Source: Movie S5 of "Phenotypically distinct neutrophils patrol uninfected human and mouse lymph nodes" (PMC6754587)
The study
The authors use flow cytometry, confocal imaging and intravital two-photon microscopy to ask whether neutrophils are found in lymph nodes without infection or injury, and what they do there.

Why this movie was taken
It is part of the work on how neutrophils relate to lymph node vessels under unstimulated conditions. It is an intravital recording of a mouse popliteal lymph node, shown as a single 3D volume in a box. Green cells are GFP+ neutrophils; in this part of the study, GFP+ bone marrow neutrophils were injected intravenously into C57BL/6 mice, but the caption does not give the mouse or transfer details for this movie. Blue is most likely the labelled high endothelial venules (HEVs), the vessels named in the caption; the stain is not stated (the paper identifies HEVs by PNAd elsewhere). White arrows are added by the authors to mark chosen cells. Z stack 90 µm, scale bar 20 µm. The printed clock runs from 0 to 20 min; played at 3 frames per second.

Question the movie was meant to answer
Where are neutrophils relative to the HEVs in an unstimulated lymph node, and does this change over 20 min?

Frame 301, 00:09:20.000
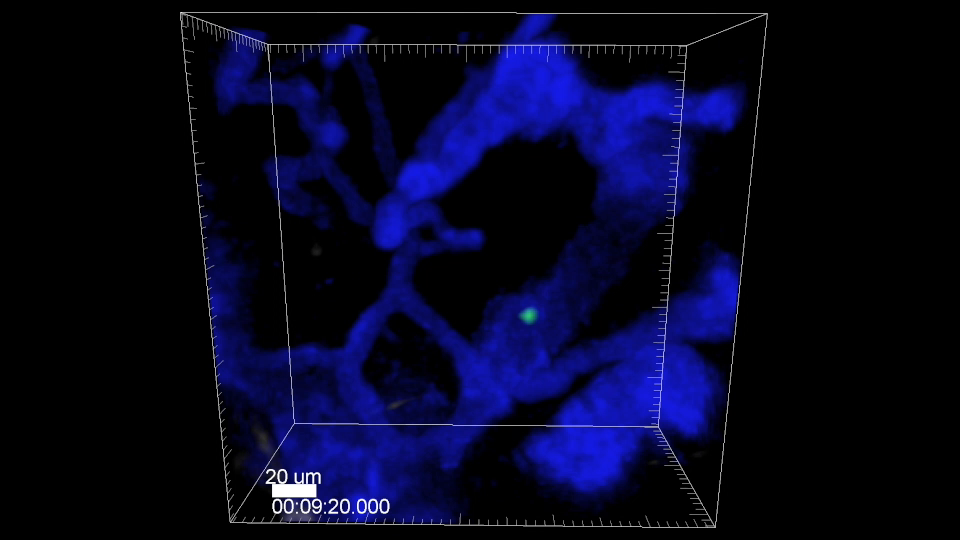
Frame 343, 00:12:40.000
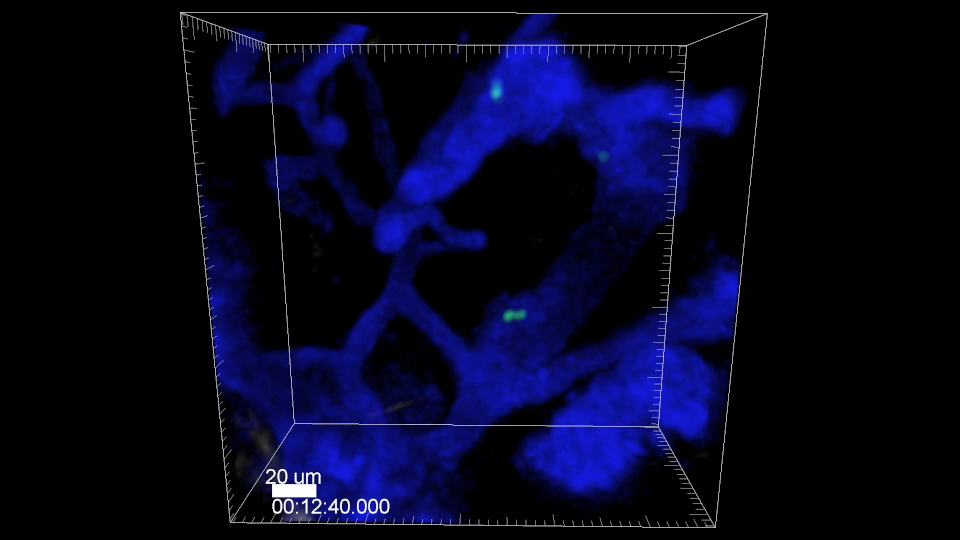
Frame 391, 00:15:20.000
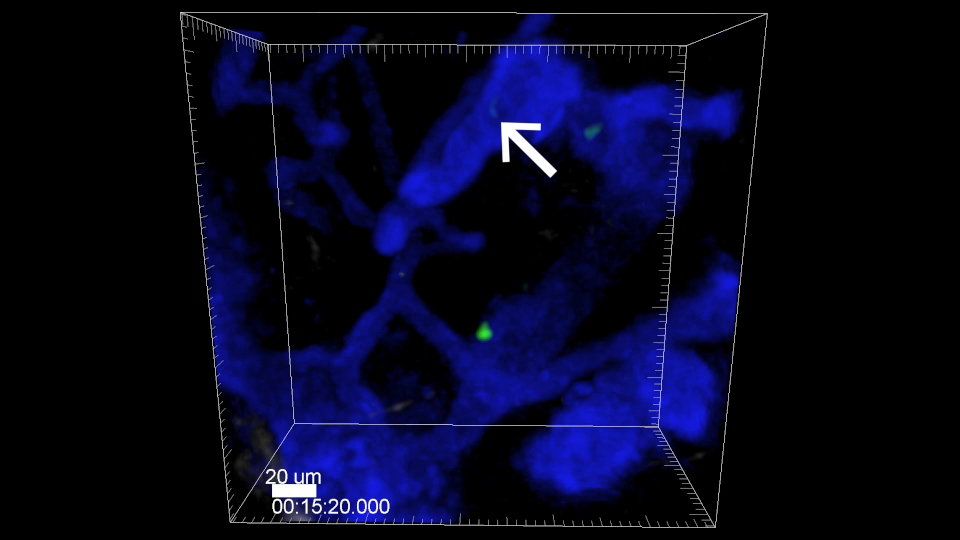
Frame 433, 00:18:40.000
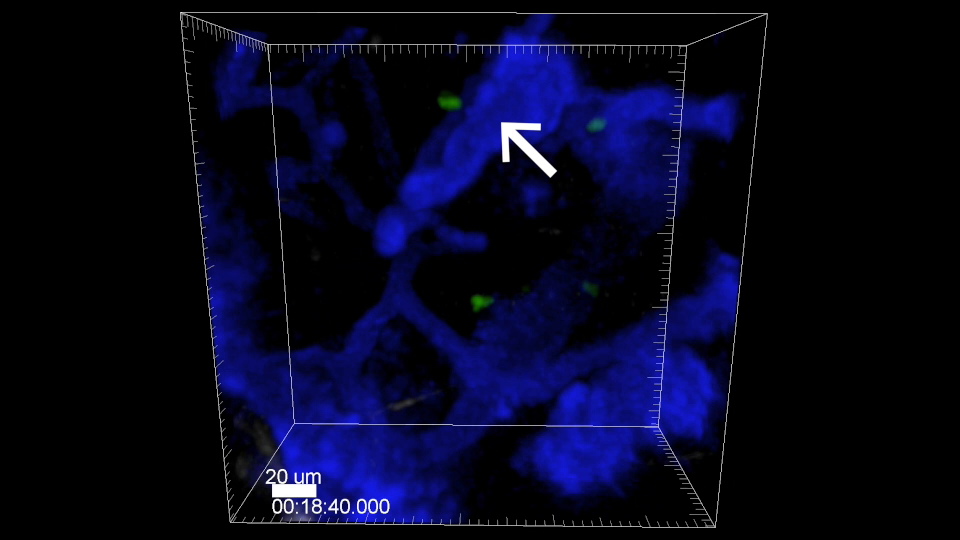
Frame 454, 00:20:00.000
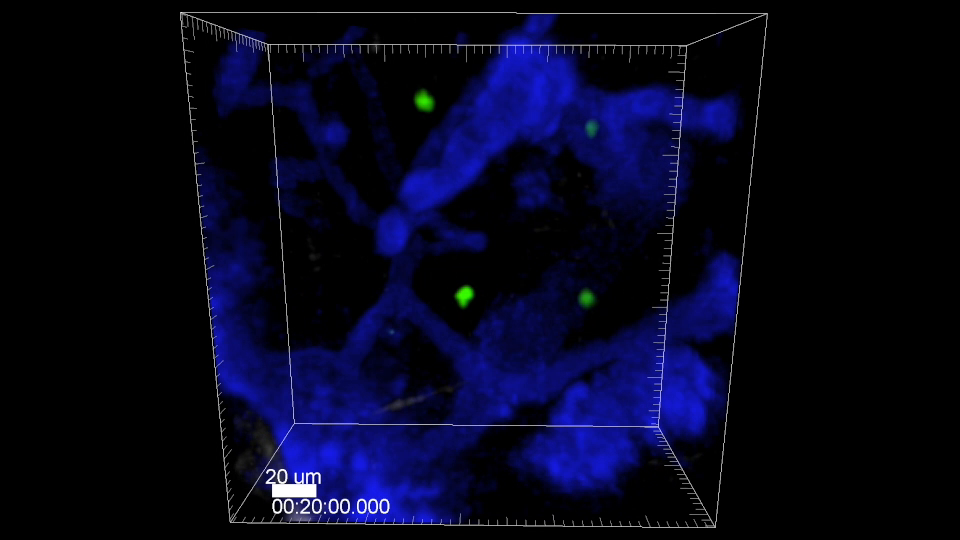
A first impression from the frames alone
The sampled depth may drift during the second half, which bears on the exit reading. Seen: from about 12:40 pale fibre-like streaks appear in the previously dark tissue inside the loop and stay in nearly one place. Pale material at a corner of the volume becomes clearer. A thin vessel looks more beaded, and its top now joins an arch that was not evident at the start. Over the same period the broad venule fades while the neighbouring trunk stays bright. Inference: different structures entering and leaving together fits slow axial drift or swelling better than tracer clearance alone. The notes compare late cell positions with the 0:00 outline, and that comparison assumes the same depth is sampled throughout. Local loss of perfusion plus a brightness change is the alternative.

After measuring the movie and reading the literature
Tissue shifts slightly but two arrowed neutrophils leave
The imaged lymph node shifts by a few micrometres and its vessel label fades unevenly, but in the flat projected view the two arrowed neutrophils (of four cells visible at the end) finish clearly outside the vessel however its outline is drawn.

The decisive test, axial registration of raw stacks, cannot be run on a rendered movie. What follows is seen in projection; depth is inferred.

The question is whether the sampled tissue changes, and whether that undermines the claim that neutrophils leave venules. Blue is an intravascular tracer, Qtracker, and grey is collagen.

Four of the six listed changes are there. The loop has no grey signal until about 12 min, then intermittent specks and a streak that recur in one place. The broad venule loses 72% of its signal, the trunk 24%, and the thin vessel fades. A granular blue patch also grows in the loop and a collagen fibre extends late. Two changes fail measurement: corner collagen is flat, and the arch was brightest at the start.

The tissue drifts, mostly sideways and early: median 3.5 µm by 12 min, then 1.3 µm. Whole-stack axial movement should change magnification in this view, and the tracker recovers injected magnifications. Results are mixed: 8 of 12 intervals include zero, but 4 of 12, all in the second half, suggest a shift of 1-2 µm, at most about one optical section. The first reader's late axial drift may therefore exist at small size; it is not established and does not explain the different onset times. Signal rising at the left while 13 of 13 vessel patches fade argues against tracer clearance alone. I favour uneven settling, tilt or swelling plus tracer loss. The cause is untested.

For the biology, four cells are visible at the end. Two, both arrowed by the authors, are outside the vessel in 20 of 20 tests with different outlines and thresholds. They move about 51 and 35 px in their last minutes, against 0.7 px and 0.3-3.8 px for nearby landmarks. Correcting the 0:00 outline for median drift increases their distance. A third, unarrowed cell beside the fading venule changes sides with the threshold; a fourth stays inside. Thus the caveat touches one of four cells and neither arrowed one. This says nothing about cells in other movies, and crossing of the wall itself is inferred because only lumen is labelled.

Of five other movies opened, S4 shows similar fibre loss with tissue shift; S2 and S3 are nearly stable sideways. The paper shows one exit in Fig. 3D and does not report drift in the parts read. Lymph node imaging drift is well known, and a later HEV study corrected for it. This is an ordinary imaging caveat.

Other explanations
1) Tracer clearance or bleaching plus reduced local perfusion, about 20% as main cause. FOR: 13 of 13 tracked vessel patches fade. AGAINST as sole cause: left and lower-left signal rises; collagen changes too.
2) Tracer leakage or uptake by tissue cells (patch and speckle), about 10%. FOR: granular patch that grows over minutes. AGAINST: grey signal appears in the same period. No cell marker, so untested.
3) Gain, display or compression change, about 12%. FOR: faint speckle rises in several places; neutrophils look brighter late; S2 collagen brightens without motion. AGAINST: area outside the box is 0 from t12, before the streaks; corner collagen flat.
4) Drift or fading alone makes the exits: about 5% for the 2 arrowed cells, given 20 of 20 threshold tests. It could matter for the third, unarrowed cell, which is -16 to -4 px (inside) on the 0:00 outline and -9 to +47 px at the same time, by threshold.

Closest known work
PMC4334969 (passages opened): nearest. Describes uncontrolled global drift as a major artefact in live-tissue imaging, in a study of T cells in lymph nodes. Same problem; it does not deal with vessel exit.
PMC9715433 (passages opened): T and B cell HEV transmigration in popliteal nodes; tissue drift corrected in xy and the same z plane chosen manually. Same organ and safeguard; different cells.
PMC3543396 (abstract in search only): movement artefacts in other tissues.
Left as new: only the numbers for this one movie.

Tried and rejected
First speckle count was inflated to about 800 px by the white arrow; redone without it. Fixed ROIs overstated fading where vessels moved (right branch 186 to 38); tracked ROIs used, though the venule and patch values remain fixed-ROI. Tracks trunkTop and holeBot failed the forward-backward check and were dropped. Template matching to t0 and in S4 hit search limits, so only S4 fibre fading is used. My first statement that axial shift is bounded at about 3 µm was too tight: the 8 best landmarks widen it to -4.0 to +5.2 µm. Box corners were read by eye, and uneven deformation can mimic magnification.

